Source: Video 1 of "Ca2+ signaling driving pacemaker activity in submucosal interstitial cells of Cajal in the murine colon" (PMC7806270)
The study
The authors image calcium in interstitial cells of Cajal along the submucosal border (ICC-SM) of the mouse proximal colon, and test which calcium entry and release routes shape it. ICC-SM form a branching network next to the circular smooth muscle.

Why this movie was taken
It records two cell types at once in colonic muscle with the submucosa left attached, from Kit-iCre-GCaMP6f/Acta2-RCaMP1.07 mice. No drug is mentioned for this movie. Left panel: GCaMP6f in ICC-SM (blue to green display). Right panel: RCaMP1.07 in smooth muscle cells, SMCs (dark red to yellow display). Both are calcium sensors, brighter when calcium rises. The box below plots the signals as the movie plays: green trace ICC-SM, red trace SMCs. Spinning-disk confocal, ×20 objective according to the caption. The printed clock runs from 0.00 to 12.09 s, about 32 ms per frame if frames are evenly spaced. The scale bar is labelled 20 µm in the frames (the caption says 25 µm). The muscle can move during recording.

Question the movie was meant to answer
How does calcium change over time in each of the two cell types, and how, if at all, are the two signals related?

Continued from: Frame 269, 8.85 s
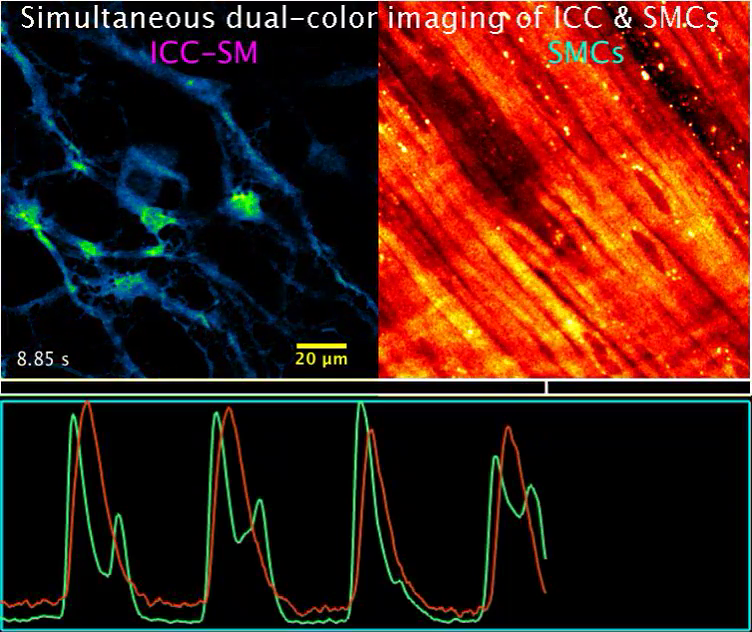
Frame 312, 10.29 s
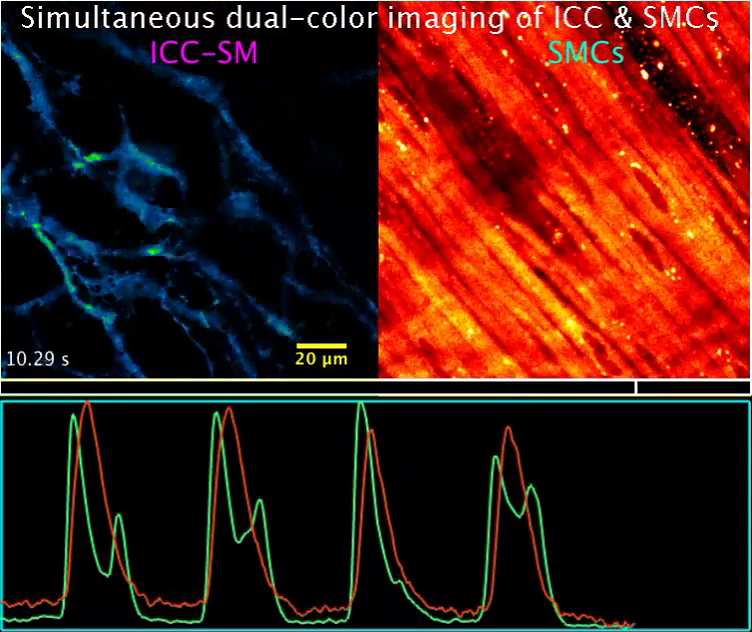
The ICC-SM network has rested after its fourth cycle and is beginning a fifth shared rise, about 2.3–2.4 s after the fourth began. GCaMP6f is back near rest across the network by about 9.1–9.3 s, including the re-fired right-hand cell.

During the rest, the same swelling on the thin lower process that fired alone near 0.9 s fires alone again: about 8 µm of it is bright from 9.48 s, brightest near 9.6 s, nearly faded at 9.81 s and gone by 10.05 s. Neither its neighbours nor the SMC signal respond, which fits confined store release too weak to depolarize the network to threshold. A site that repeatedly fires on its own probably has a locally rich store or channel cluster. Because the network is quiet again at 10.05 s, this event probably did not trigger the fifth rise.

By 10.29 s the left branch, left branch point, central cell's upper edge and the swelling below it rise together, again favouring shared depolarization. The right-hand cell also starts, faintly and in step with them rather than ahead, so its early start last time was not a fixed leading role. The plotted SMC baseline has drifted down slowly, but RCaMP1.07 over most of the bundle has not, so the drift is probably local and not loss of calcium across the muscle.

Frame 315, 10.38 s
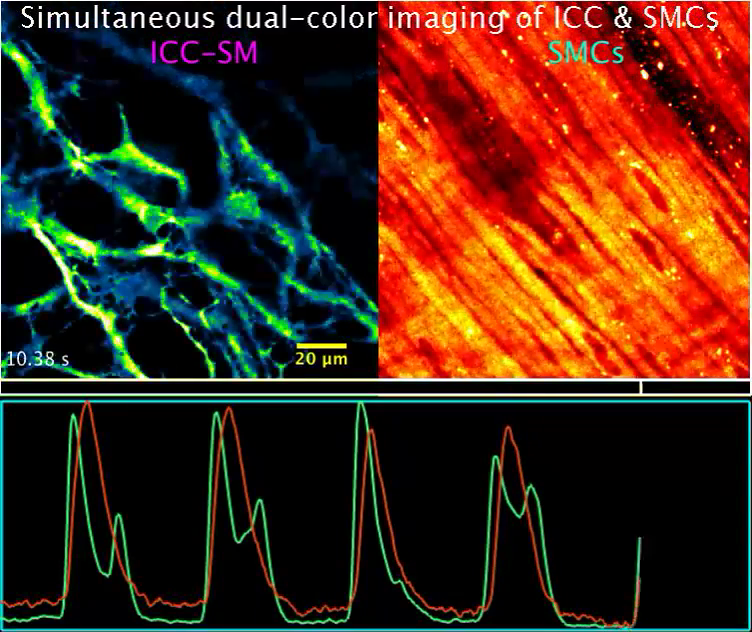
The ICC-SM network is in the steep upstroke of its fifth shared calcium rise, and the SMCs are already following. Between 10.32 and 10.35 s GCaMP6f jumps in the left branches, the central cell, the right-hand cell and the far-right process, then strengthens by 10.38 s. As before, no front spreads from the early sites, which fits a shared depolarization opening calcium channels, with store release probably amplifying entry at these favoured sites. The thick upper process and the lower cell body stay dim while their thinner neighbours fill, so their lateness is reproducible.

The SMC signal lifts by about 10.32–10.35 s and is clearly up at 10.38 s, with RCaMP1.07 brighter along the bundles. That is some 60–90 ms after the first ICC-SM sites rose. The right-hand cell rises in step with those sites this time, whereas in the fourth cycle it led them by about 0.1 s. The muscle did not start correspondingly early then, so its timing seems tied to network recruitment rather than to that cell, though a common input is still possible.

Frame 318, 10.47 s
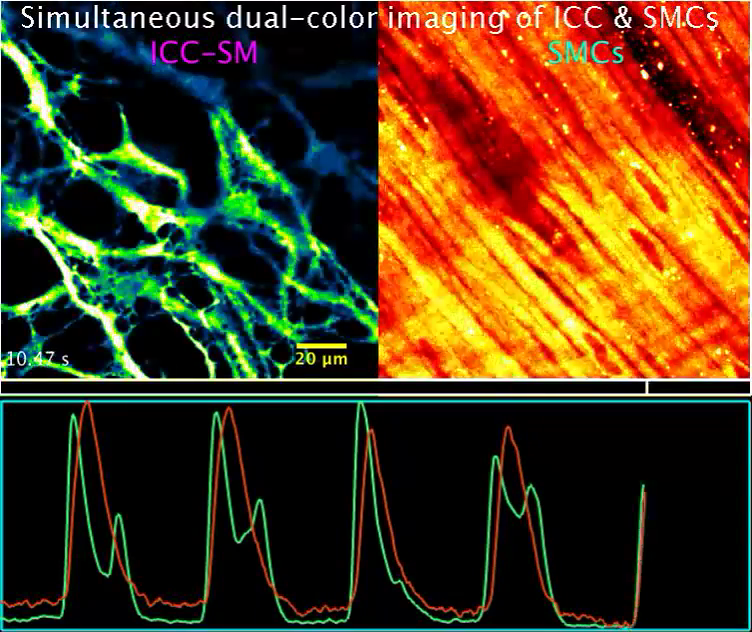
The ICC-SM network is still filling with calcium in its fifth shared rise, while the SMCs are now climbing steeply. From 10.38 to 10.47 s GCaMP6f strengthens in the left branches, central cell and lower process, and many fine processes fill in. The lower cell body, dim at first, is now clearly brightening, which suggests slower spread or local store release into it. The thick upper process still lags.

The right-hand cell behaves differently: its body hardly brightens after 10.41 s, and the ICC-SM trace levels off by 10.44–10.47 s, so far below its four earlier first peaks. Entry may already be balanced by channel inactivation and calcium removal, or its store release may be weak this time.

RCaMP1.07 brightens along the whole SMC bundle, and its trace keeps rising at a near-constant rate as the right-hand cell stalls. L-type calcium entry driven by the wider network's depolarization would explain this, again arguing against SMC calcium tracking that one cell, though slower sensor kinetics could also prolong the rise.

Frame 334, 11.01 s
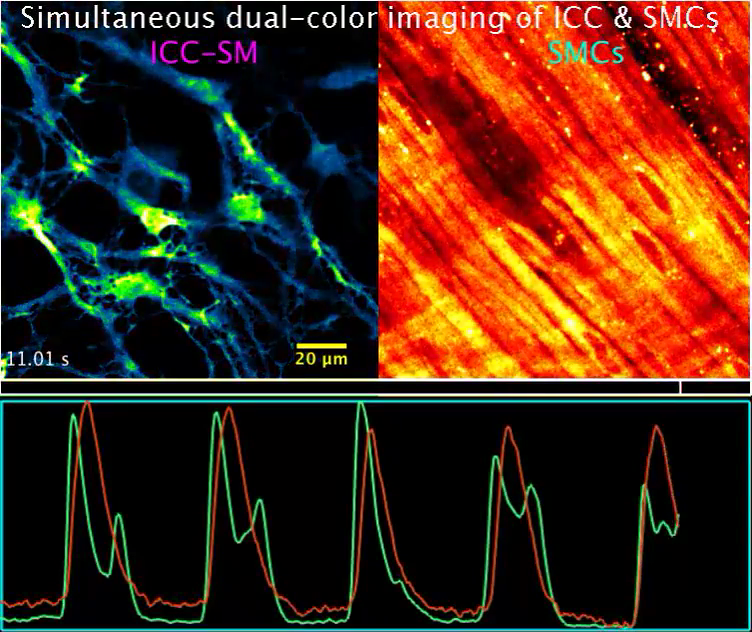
The fifth shared rise has peaked and is draining, and the right-hand ICC-SM cell is re-firing. GCaMP6f stays high across much of the network to about 10.65 s, then falls in most thin processes, while the left and central cell bodies stay raised. The lower body fills late, brightest around 10.65–10.74 s, and the thick upper process also brightens late. This again fits slower local release or spread outlasting the shared entry.

The right-hand body dims, then by 11.01 s brightens again as its processes fade; its trace shows a small bump near 10.8 s before this rise. Its first peak is the smallest of the five, but the second is still climbing, so the idea that a weak first release leaves more for the second is not yet tested.

SMC calcium peaks near 10.6 s, within about 0.05 s of the wider network and about 0.15 s after the right-hand cell's first peak. It is at least as high as in the fourth cycle and falls through the re-firing. Muscle calcium therefore still appears tied to shared network drive rather than this cell's amplitude, though muscle refractoriness could also hide a response. As it falls, the tissue slides by about 1.0 µm, greatest near 10.95–11.04 s, which is probably the strongest contraction of the five.

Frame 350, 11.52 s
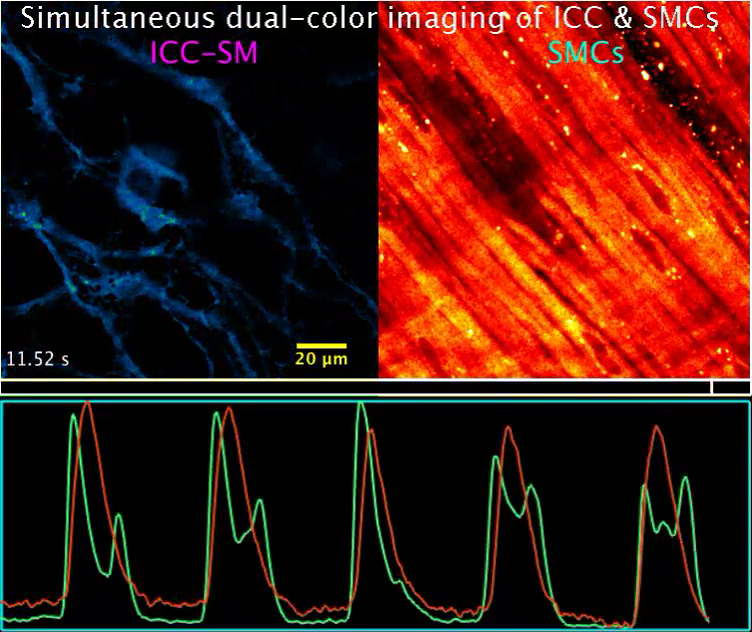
The ICC-SM network is ending its fifth shared cycle, and the right-hand cell has completed its re-firing without re-exciting the muscle. Its GCaMP6f peaks near 11.13–11.16 s, about 0.7 s after its first peak, and the rise reaches a short way into the process linking it to the upper process. Most other ICC-SM are already fading, which favours local store release over a new shared depolarization.

This second peak slightly exceeds the cell's first. Across five cycles, weaker first peaks tend to precede higher second ones, consistent with spared store calcium. Leftover calcium between peaks also lifts the later second peaks, however, so peak height alone does not establish larger release.

The right-hand body and the central cell's lower edge clear last: both are still clearly raised at 11.43 s and slightly raised at 11.52 s, after most thin processes, probably through slower extrusion or prolonged release. SMC calcium falls smoothly to near baseline by 11.52 s, again following the shared rise; refractoriness could still mask a response.

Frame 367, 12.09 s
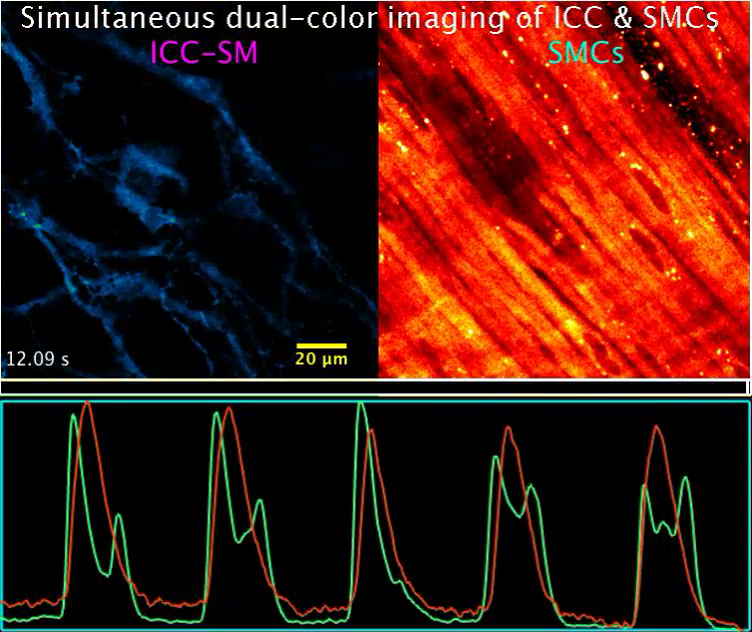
Both cell types have returned to rest after the fifth cycle, and the recording ends before a sixth would be due, at roughly 12.5–12.7 s if the 2.2–2.4 s pacing held. GCaMP6f reaches rest in the right-hand cell and along the central cell's lower edge, the last to clear, by about 11.7 s, and RCaMP1.07 settles with no late muscle response. The tissue slides back almost to its starting place by about 12.0 s, which fits the muscle relaxing after its calcium has fallen. The pause probably reflects closed channels, continued calcium removal and store refilling. The left-cell spots persist, still favouring sensor-rich cytoplasm.

Across the movie, each of five shared ICC-SM rises was followed by one SMC transient and then one small tissue movement, while lone ICC-SM events and re-firings gave no visible SMC response. This one-to-one order supports network depolarization driving muscle calcium entry and contraction, but without blocking either cell type, a common input remains possible.

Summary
ICC-SM form a pacemaker network beside the circular muscle. In other gut work, ICC calcium opens Ano1 channels (PMC6416298), and the depolarization passes through gap junctions to SMCs, opening L-type calcium channels. Here both cell types cycled five times and rested between cycles. Network rises began near 1.05, 3.30, 5.67, 7.92 and 10.29 s, about every 2.2–2.4 s. Distant ICC-SM brightened within roughly 60 ms with no travelling front, so a shared depolarization probably opened calcium channels, with store release amplifying entry at favoured sites. Thin processes filled and cleared early, while some cell bodies ran late. SMC calcium rose along whole bundles, peaked near 1.4, 3.7, 6.0, 8.2 and 10.6 s, then returned to rest. After each SMC peak both layers slid 0.6–1.0 µm along the muscle axis and back, probably contraction. The right-hand ICC-SM cell fired again 0.6–0.8 s after its first peak in every cycle except the third, and started the fourth rise alone about 0.1 s early. One swelling on a thin lower process fired alone near 0.84–0.99 s and again near 9.6 s.

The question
The movie answers this partly. It shows the timing clearly: five ICC-SM rises, each followed by one SMC transient. At half-height, SMC calcium trails the wider ICC-SM network by about 0.05–0.12 s, shortest in the fourth cycle and longest in the third, and the two peak within about 0.05 s of each other. The plotted ICC-SM trace gives a longer peak lead, 0.13–0.2 s, because it follows one early-peaking cell. SMC amplitude does not follow that cell: the SMC rise is about 15% smaller in cycle three, when the cell's first peak is largest, and recovers in cycles four and five, when it is smallest. Causation is not shown. Nothing was blocked, a common input remains possible, and sensor kinetics could shape the delay; a related RCaMP decays more slowly than a GCaMP in vitro (PMC3586699).

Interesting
1. The right-hand cell's second peak was absent in cycle three, after its largest first peak, and largest in cycles four and five, after its two smallest. Spared store calcium could explain this. Confidence is low: five cycles, one cell, and residual calcium lifts later peaks. The third SMC transient was the smallest and briefest, and the movement after it the smallest, so late ICC-SM firing might prolong muscle calcium. Blocking store release while recording many cells would test both.

2. The left branch and the swelling below the central cell rose early repeatedly, while the upper and lower cell bodies ran late. The upper body fired strongly only in cycle two and stayed weak in the others. The pattern is fairly certain; clustered channels or release sites, and slower spread into bodies, are guesses. Faster imaging, channel staining and separate blockers of entry and release would help.

3. The same swelling on the thin lower process fired alone twice and also re-fired late in cycle two. At 9.6 s it recruited neither network nor muscle, suggesting a threshold for spread. Confidence is moderate: its 0.84–0.99 s event directly preceded a network rise, as did the right-hand cell's solo start before 7.92 s. Local calcium uncaging with voltage recording would test it.

